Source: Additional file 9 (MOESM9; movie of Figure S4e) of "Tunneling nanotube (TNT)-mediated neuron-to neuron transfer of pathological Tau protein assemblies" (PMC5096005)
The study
The authors use cultured mouse neuronal CAD cells and rat primary cortical neurons to study tunneling nanotubes (thin, actin-containing membrane bridges between cells) and their relation to the protein Tau.

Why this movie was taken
It is part of the basic characterisation of thin connections between CAD cells; no Tau treatment is mentioned for it. Living cells were infected with a lentiviral vector encoding mCherry-actin and incubated with a fluorescent taxol-based tubulin tracker. Only the mCherry-actin channel is shown, in white on black, so brightness reports labelled actin. Single panel, one focal plane, laser-scanning confocal, 40x oil objective, live at 37 °C. The legend gives one image every 25 s for 13 min; the file has 26 frames, slightly fewer than that implies, so exact timing is unsure. No clock or scale bar is visible in the supplied frames.

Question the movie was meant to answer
How do neighbouring cells and the thin actin-containing extensions between them behave over time?

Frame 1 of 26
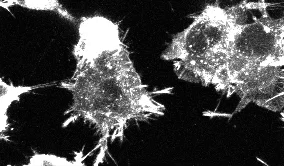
These CAD cells, a mouse neuronal line, are held in shape by a cortex of actin filaments that constantly assemble and disassemble. Bundled filaments push out filopodia, while branched networks drive broad, flat lamellae. In other work, tunneling nanotubes are actin-containing membrane bridges that form either when a protrusion reaches a neighbour or when touching cells move apart. The movie asks how long such links last and how the cells around them behave. The mCherry-actin marker reports both filaments and unassembled actin, and the taxol-based tracker could itself stabilise microtubules and alter behaviour.

At the start, the cells are spread and actively exploring. The central cell bears actin-rich spikes around its free edges, and two or so fine, straight strands join it to the cell on its left, the best nanotube candidates here. One focal plane cannot show whether they hang above the substrate or are open-ended. The saturated, rounded mass at the central cell's upper end is probably a thicker, strongly expressing neighbour pressed against it. The clustered cells opposite share actin-rich contacts around dim nuclei, carry bright puncta that may be endocytic or vesicle-associated actin, and extend a thin, ribbed lamella into the gap. No bridge yet spans that gap to the central cell.

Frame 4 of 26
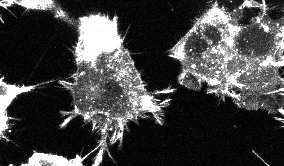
The cluster cells are trading one protrusion for another, while the strands to the central cell's left neighbour hold. Within about 75 s, the cluster's lower edge loses its spiky bundle and the fine strand beside it. The adjoining cluster cell spreads a broad, ribbed edge nearby, so the cluster's overall area hardly changes. The lamella facing the gap first broadens, then collapses into a narrow, actin-bright point with a concave edge. This sequence fits protrusion by branched actin followed by lost adhesion and probably myosin-driven contraction, though neither adhesion nor myosin is labelled.

The central cell barely moves, yet it keeps remodelling its spikes: those facing the gap splay into a fan, and a fine filopodium now points toward the cluster without touching it. At least one left-hand strand still reaches the central cell, so it outlasts the cluster's lost strand. Below it, a fine filopodium from each cell points at the other across a narrow gap. A very faint straight line rising from the left neighbour toward the upper cell may be another, actin-poor or out-of-focus bridge.

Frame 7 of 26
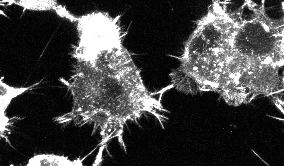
The cluster has switched to local protrusion, and the gap to the central cell is closing at one spot. Over about 75 s, its small lower lamella spreads into a ribbed fan, probably branched actin pushing between thin bundles. The central cell's spikes lengthen and converge at the same place, so that by the last two frames one tip abuts or overlaps the fan. This is a first candidate contact made by protrusion, but membrane fusion or an open channel cannot be judged. Nearby, the cluster's pointed corner rounds up and leaves a fine spike whose tip hardly moves, as a retraction fibre would. A second ruffled lamella swells along the lower edge.

On the other side, one link replaces another. The left neighbour's bright strand lets go of the central cell within about 25 s, and its free end swings away and shortens, so it has detached. Within another 25 s the two opposed filopodia below it meet or overlap as a much fainter, continuous strand, again a contact made by protrusion. The faint line toward the upper cell brightens along one segment, supporting a real actin-containing link, perhaps moving into focus.

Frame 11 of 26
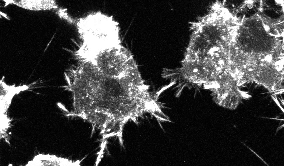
The cluster keeps protruding, but the candidate contact with the central cell does not mature into a clear bridge. Over about 100 s, its gap-facing fan breaks into separate fingers, suggesting that the branched network between bundles disassembles while the bundles persist or lengthen. The central cell's spike holds its tip beside them, so touch or overlap remains possible. The lower lamella instead swells into a rounded lobe with radial ribs, then grows a dense spike at one side, consistent with branched assembly followed by local bundling.

The central cell condenses its lower-left spikes into a blunt actin-rich club. Below, its straight strand to the lower neighbour loses most of its actin signal without clearly breaking, while the thicker process beside it survives. The new faint strand to the left neighbour stays continuous throughout. On the upper faint line, the bright segment shortens from the left neighbour's side, its near end drawing back toward the upper cell over about 100 s. A whole-field focus change would not shift one end steadily, so actin is probably withdrawing along this link.

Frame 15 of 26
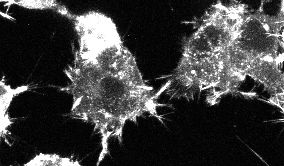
The cluster pulls in one protrusion while re-extending another, so its contact with the central cell strengthens. The lower lobe keeps its rounded edge for about 25 s, then collapses within the next 25 s into a bright-tipped wedge and finally a small ruffled tuft, probably as adhesion fails and contraction outpaces assembly. Its side spike instead swings across to the next cell's lower edge, framing an open gap between them.

Facing the central cell, the separate fingers refill into a broad, ribbed lamella, suggesting that renewed branched assembly uses surviving bundles as scaffolding. The central cell's spike keeps its tip there, and a second fine strand now nearly bridges the gap above it, though a nanotube remains unproven.

The central cell's club folds back against its edge within about 50 s. The left-hand strand still spans, now visibly as two halves: a bright filopodium from the central cell overlaps a dimmer one from the neighbour. The upper faint line comes apart. Its bright segment keeps retreating toward the upper cell and condenses into a bead, while the neighbour's dim half ends short of it. Actin buckling or coiling inside a shortening filopodium, seen in other cells (PMC8960877), could make such a bead.

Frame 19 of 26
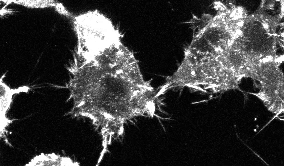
The cluster cell turns its exploratory fan into a tapered process held at the central cell, so the contact now looks more like a load-bearing link. Over about 75 s the ribbed lamella narrows around the central cell's spike. By the last frame the loose ribs beneath it have gone, and a dense actin bundle runs from the spike along the cluster's newly concave lower edge. An inward-curving bundle anchored at both ends suggests tension, probably from myosin. The broad base makes this an adhesive contact drawn taut rather than a proven nanotube. The fine strand above it becomes fainter.

Farther along, the ruffled tuft resolves into a long straight spike plus edge bundles. The adjoining cluster cell spreads around the opening between them, which shrinks and rounds within about 50 s, bordered below by an actin strand.

The left-hand link nearly parts, as the central cell's half tilts away from the neighbour's filaments, then overlaps them again within about 50 s, as two separate filopodia could. On the upper faint line the bead dims and brightens again, so focus contributes, but it ends closer to the upper cell and a gap still separates it from the neighbour's half. This favours withdrawal of actin toward both cells over a pure focus change.

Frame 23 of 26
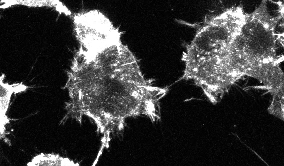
The cluster cell now pulls its body away while its contact with the central cell holds, drawing the broad process into a thin bridge. Over about 50 s the base narrows as the cell's edge rounds up, and by the last two frames a straight, actin-containing strand spans the widening gap. This is the movie's clearest case of the pulling-apart route to a nanotube-like link. Its dimness beside the central cell's thick spike suggests fewer filaments, and its straightness suggests tension. Whether it is open-ended remains unknown.

Probably released from that pull, the taut lower-edge bundle splits, and a bright-edged wedge pushes outward beside it. The strand bordering the opening between cluster cells thins and loses continuity as the opening widens.

The left-hand strand parts within about 25 s. The central cell's half swings upward, splays and disappears within another 50 s, while the neighbour keeps a stub. That pivoting favours true detachment over focus shift, perhaps of two abutting filopodia.

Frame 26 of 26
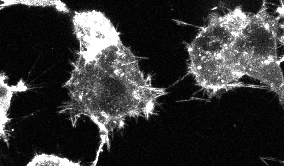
The cluster cell keeps rounding up, yet its thin bridge to the central cell survives to the last frame, about 75 s more, and lengthens by roughly half as the cell's edge recedes. The strand stays nearly straight, as a link under tension would, and becomes somewhat dimmer, as if its actin were being spread over a greater length. The movie therefore supports formation by pulling apart, but ends without showing what finally happens to the bridge or whether it carries cargo.

Along its lower edge, the same cell collapses its wedge within about 25 s into stacked actin bundles. Over the next 25 s these meet or overlap the neighbouring cluster cell's spike, and several parallel strands then close off the opening beneath the two cells. Bundles probably slide and become crosslinked there, turning exploratory protrusions into a shared-looking edge.

A long, fine protrusion from a cell outside the view bends, then shortens abruptly to a folded remnant within about 25 s, suggesting lost anchorage and recoil. The left neighbour keeps fine strands, but none clearly rejoins the central cell, which supports the earlier detachment.

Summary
These CAD cells explore with two actin machines: bundled spikes, and lamellae probably driven by branched assembly. Adhesion and probably myosin tension, both unlabelled, then decide what persists. At 25 s per frame, the cluster cell trades one lamella for another, then extends a ribbed fan that meets or overlaps the central cell's spike by about 2.5 min (frame 7). The fan breaks into fingers, refills by about 5.8 min (frame 15), and narrows into a taut process by 7.5 min (frame 19). As the cluster cell rounds up, this process thins into a straight actin-containing bridge by about 8.8 min (frame 22), still present and nearly two-thirds longer at 10.4 min (frame 26). Meanwhile the central cell, which hardly travels, swaps its bright strand to the left neighbour for a fainter one at about 2 min, and loses that at about 7.9 min (frame 20). The cluster's lower edge replaces short-lived lamellae with parallel bundles. If the movie really lasts 13 min, all these times lengthen by roughly a quarter.

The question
The movie answers this partly. Neighbouring cells mostly stay put while their edges remodel within tens of seconds, and their thin links are dynamic. One bridge forms when a protrusive contact (frames 7–15) is tightened (frame 19) and drawn out as the cell body withdraws (frames 22–26), a clear pulling-apart sequence. It lasts at least about 100 s. On the left, the original strand detaches at frame 5. Two opposed filopodia then form a fainter link by frame 6, which nearly parts at frame 17 and separates at frame 20, after about 5 min. The movie does not show whether any link is open-ended, lifted off the substrate or carrying cargo, and one focal plane leaves some changes ambiguous.

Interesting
First, some links may be two abutting filopodia rather than one tube. The left link forms, slips and parts as two halves. The upper faint line also comes apart: its bright segment draws back toward the upper cell as a bead (frames 7–18), while the neighbour's dim half stays behind. In CAD cells, what looks like one nanotube is usually a bundle of thinner tubes, some with tips from opposite directions (PMC6341166). Confidence is moderate; z-stacks with differently labelled membranes in each cell would test it, because an empty membrane tube could persist where actin is lost.

Second, the new bridge is much dimmer than the central cell's spike and dims further as it lengthens, by about a third over 100 s against roughly 6% across the whole field. It may be mainly a membrane tether whose few filaments are spread ever thinner, or lie slightly out of focus. Confidence is low; a membrane marker, optical sectioning and laser cutting to measure recoil would help.

Third, the cluster's fan loses the sheet between its ribs, then refills there. Surviving bundles may template the next lamella and stabilise contact. In another CAD-cell movie from this study, ribbed fans also break into fingers before a long thin strand spans to a neighbour. Arp2/3-dependent branching limits nanotube formation in CAD cells (PMC10711657), so the fingered phase may favour links and the refilled one broad contact. Confidence is moderate for the cycle, low for the mechanism; Arp2/3 inhibition with fascin imaging would test it, as would repeating without the taxol-based tracker.

